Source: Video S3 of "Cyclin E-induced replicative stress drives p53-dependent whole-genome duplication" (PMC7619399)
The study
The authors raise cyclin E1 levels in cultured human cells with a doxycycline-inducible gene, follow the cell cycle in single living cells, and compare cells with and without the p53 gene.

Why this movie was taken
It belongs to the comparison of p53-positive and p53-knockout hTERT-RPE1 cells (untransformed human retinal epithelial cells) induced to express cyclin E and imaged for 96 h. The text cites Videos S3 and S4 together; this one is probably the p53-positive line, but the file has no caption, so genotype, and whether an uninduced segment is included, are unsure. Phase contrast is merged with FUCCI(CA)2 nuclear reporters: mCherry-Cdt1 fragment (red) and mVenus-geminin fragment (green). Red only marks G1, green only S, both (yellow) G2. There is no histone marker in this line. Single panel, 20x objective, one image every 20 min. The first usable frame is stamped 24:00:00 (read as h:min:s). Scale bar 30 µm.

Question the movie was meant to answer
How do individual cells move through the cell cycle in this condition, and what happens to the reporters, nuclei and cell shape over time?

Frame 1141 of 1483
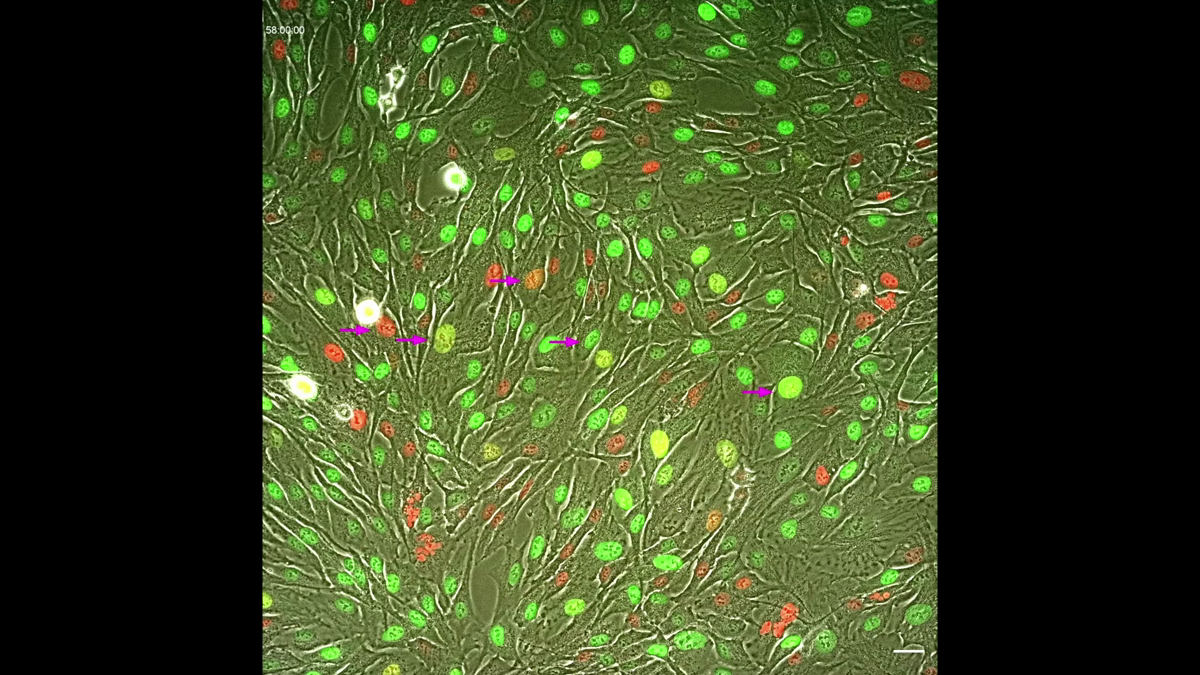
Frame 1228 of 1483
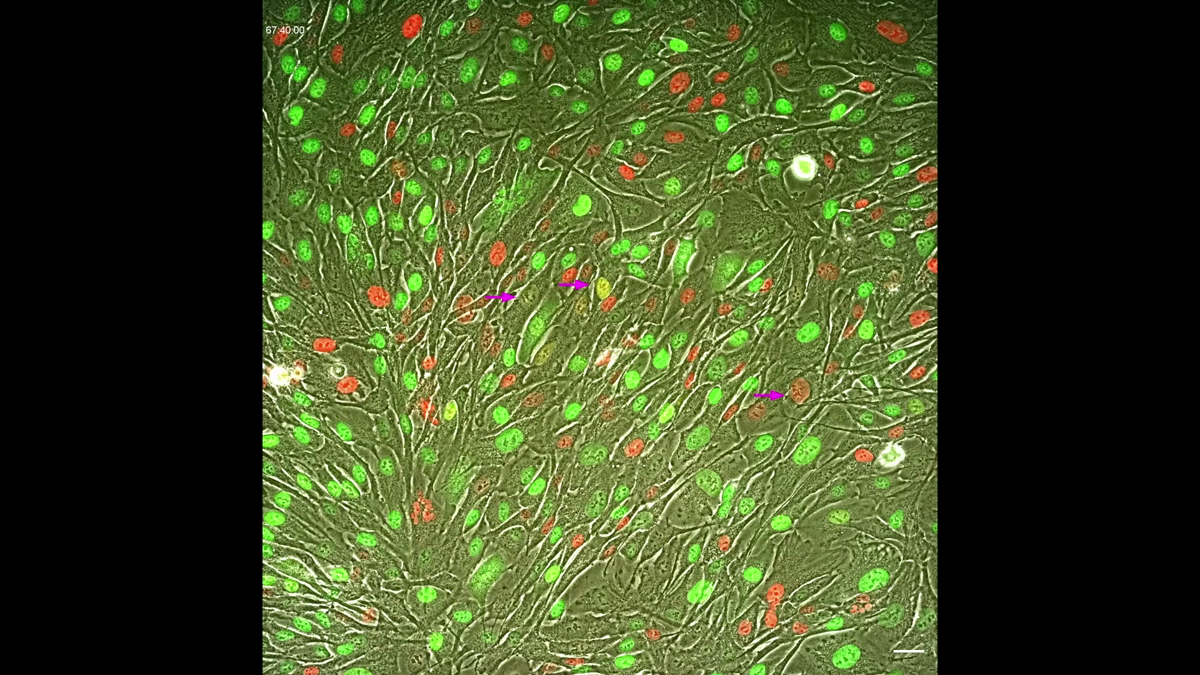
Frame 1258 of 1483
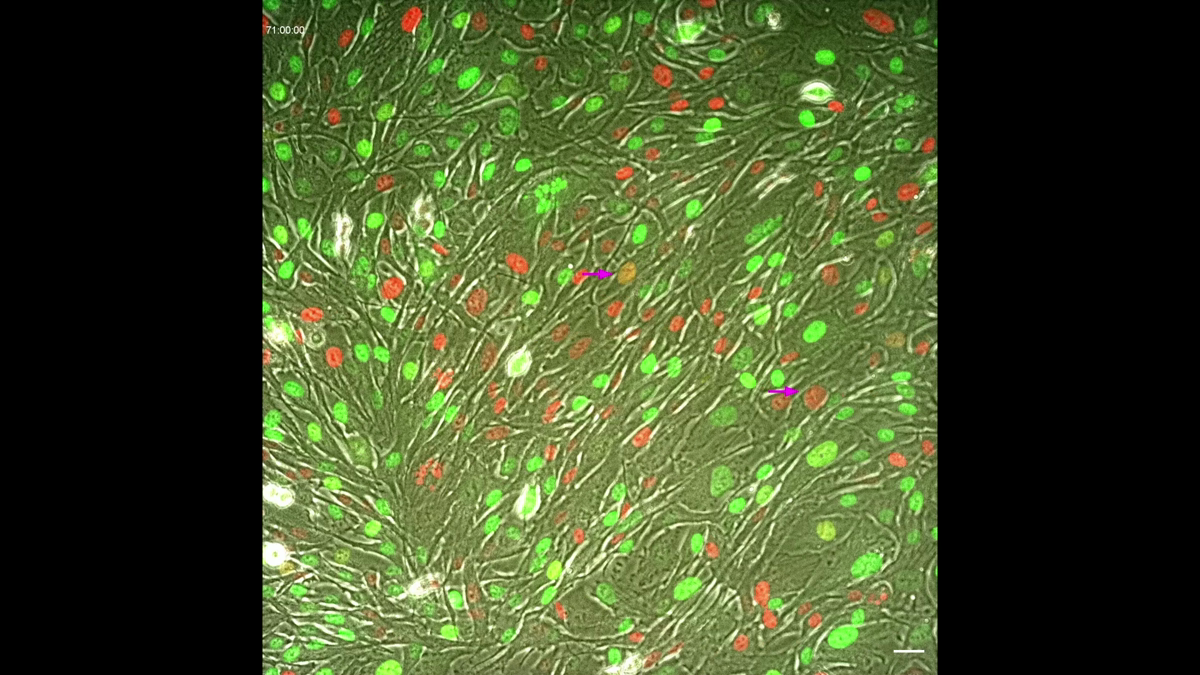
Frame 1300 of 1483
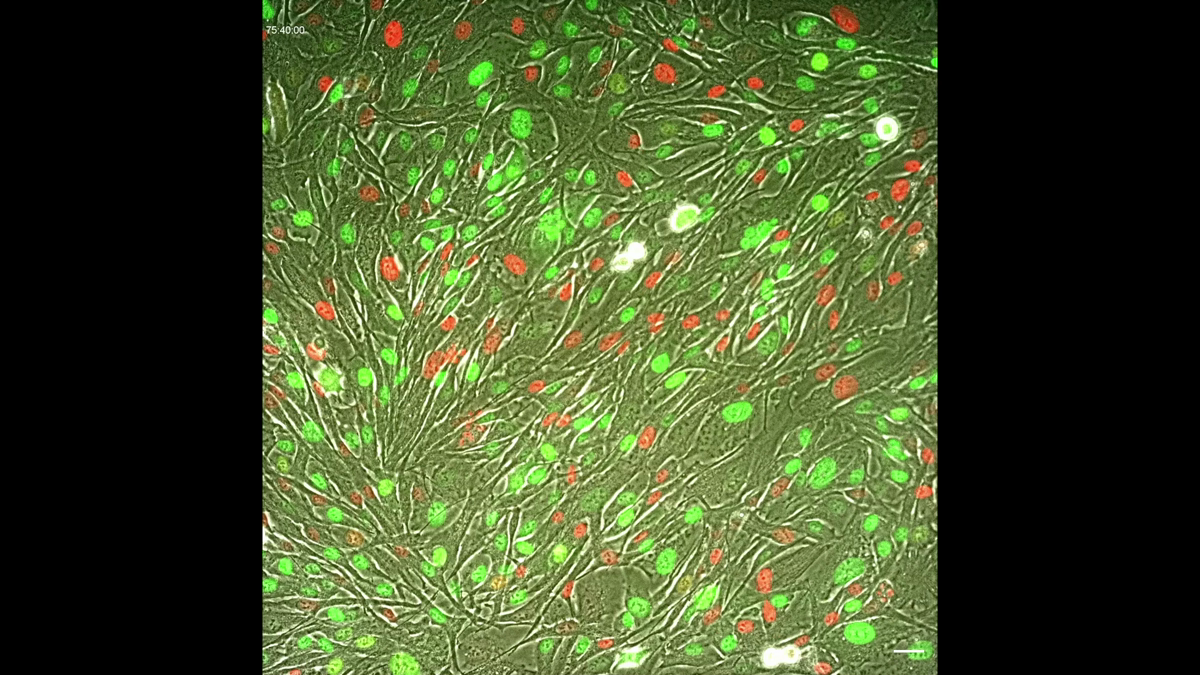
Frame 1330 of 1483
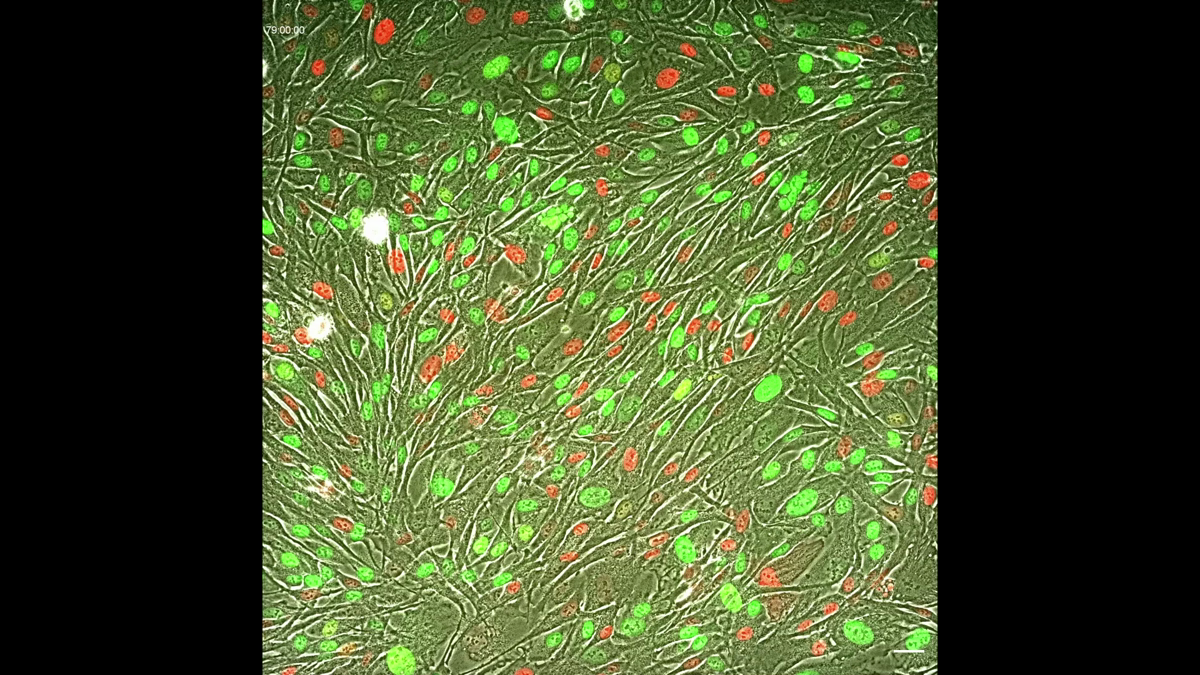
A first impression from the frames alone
A shattered, undivided nucleus runs a whole reporter cycle with its lobes in step. Seen: a long-rounded cell flattens into a cluster of Cdt1-positive fragments. The cluster loses Cdt1, gains geminin in many lobes, becomes mixed, and finally loses geminin while keeping Cdt1. No rounding is seen over roughly 40 h. Established: geminin gain after Cdt1 loss reports S entry, and geminin loss reports APC/C activity. Inference: this fits slippage, then an S/G2-like phase, then G2 exit in one micronucleated cell with presumed intact p53. A shared cytoplasm may synchronise all the lobes, even though micronuclei are often thought to replicate poorly. The background does not predict continued cycling after a failed mitosis in p53-positive cells.

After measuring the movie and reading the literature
Shattered-nucleus cell completes another reporter cycle without dividing
One human cell from a p53-positive line with forced cyclin E stayed rounded for over nine hours, flattened undivided with its nucleus in many pieces, and the pieces then passed together through the colours of another cell cycle without rounding; of five such cells followed, only this one was seen to do so completely.

The tests that would settle this, EdU or PCNA for replication, a histone and a membrane marker, and a p53/p21 readout, do not exist in this movie. Replication and mechanism are therefore untested; what follows is reporter behaviour.

In the induced half of Video S3, labelled RPE1 WT + Dox, one cell does what the first reader described. A large flat cell with one yellow, G2-type nucleus contracts about 46 h after induction, is round in every image, and flattens undivided at 55 h 40 min with its nucleus in many Cdt1-positive pieces: over nine hours in a failed mitosis.

Cdt1 is then lost within two to three hours, geminin rises from about 59 h, Cdt1 returns from about 76 h, and between 88.7 and 92 h geminin falls from 105 to 2 units while most Cdt1 remains. No rounding is seen. Lobes share one red/green ratio (spread up to 5 degrees in 18 of 21 frames) whereas separate nuclei differ by about 40 degrees; three frames, two of them within the colour switches, were not usable. Shared colour argues for one cytoplasm, since reporters are degraded cell-wide and imported into each lobe. It does not show that every lobe replicates. Geminin also spread into the cytoplasm around 66-68 h and refilled the lobes, perhaps brief envelope leakage, with a local focus change not excluded.

The count limits the claim. Of five shattered cells followed in this field, three lost Cdt1 and turned green, but only one was seen to reach geminin loss; two stayed red for at least 16 h. Four uninduced frames showed none. In the p53-knockout movie two of two went green then yellow or orange, neither clearly losing geminin. That is too few for a genotype comparison.

Geminin half-loss here, about 100 min, is slower than mitotic exit (32 min) but more than one SD faster than mean bypass (261 +/- 134 min), so bypass is likely, not shown.

The paper counts fragmentation and plots bypass, and no passage or supplementary page I viewed follows a fragmented nucleus onwards. Main Fig 5, which shows this experiment, was not available. The nearest opened work already describes slippage followed by another S phase, with p21 choosing the route, and multinucleated cells that endocycle. RPE1 cells normally arrest after mitoses over an hour; one cell hints that cyclin E can let a cell past that timer, while the two red cells suggest it often does not. I judge this real, and a new case of a known kind.

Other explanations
1) Overlapping cells or identity swap: about 5%. Lobes share one outlined cytoplasm at 1231-1243 and change colour together; neighbours pass close at 1195-1204 and 1342-1459, and no membrane marker exists.
2) Reporter turnover without DNA synthesis: about 20%; not excludable.
3) Replication synchrony of all lobes: not established; shared cytoplasmic supply suffices, and a preprint reports asynchronous micronuclei.
4) Geminin fall from death, rupture or bleaching: about 7%. Red is mostly retained and neighbouring green nuclei stay bright, but phase detail is poor in the crowded end.
5) The 66-68 h dispersal as an abortive second mitotic entry: about 25%; no rounding, Cdt1 still low. Envelope leakage or a local focus/tilt change is more likely; none is tested.
6) This cell has lost p53 function, or expresses unusual cyclin E: untested; genotype is from the title card only.

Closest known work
Nearest: PMC12871375 (opened passages; 2026 preprint citing the source paper): breast cancer cells under genotoxic drugs; high p21 gives G2 exit, insufficient p21 gives 10-35 h mitosis, slippage and a second S phase; micronuclei replicate, some asynchronously. Differs: a single nucleus reforms, other cells and trigger.
PMC5177773 (opened passages): paclitaxel-treated Hey cells with FUCCI; endomitosis gives multinucleated cells that continue endocycling. Differs: cancer line, trigger, older FUCCI.
PMC12316910 (opened passages): RPE1 mitoses over about 60 min normally lead to p53-dependent G1 arrest; no cyclin E test of this timer found in the passages read.
PMC7542455 (opened passages): cyclin E1 in RPE1 raises aberrant mitoses, mitotic duration unchanged; nothing on fate of fragmented nuclei there.
PMC6721583 (opened passages): asynchrony of micronuclei and main nuclei.
Abstract only: PMC7463708, PMC4946878, PMC5391719.
LEFT AS NEW: one example in a p53-positive, cyclin E-induced RPE1 culture where failed mitosis and then a rounding-free G2 exit follow in series in a shattered nucleus.

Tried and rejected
Disc measurement gave false green peaks at 56-57 h and 91 h from neighbours; replaced by a red-gated mask for geminin loss. Lobe segmentation at 1123, 1135 and 1438 dropped from the synchrony claim. Global defocus not supported for the 66-68 h dispersal; local focus not testable. 'All shattered p53-positive cells cycle' rejected: 2 of 5 stayed red. 'Shattered knockout cells stall in G2' not claimed: only 2 followed, one still turning orange at the end. Three searches for S entry after slippage with FUCCI returned mostly unrelated papers.

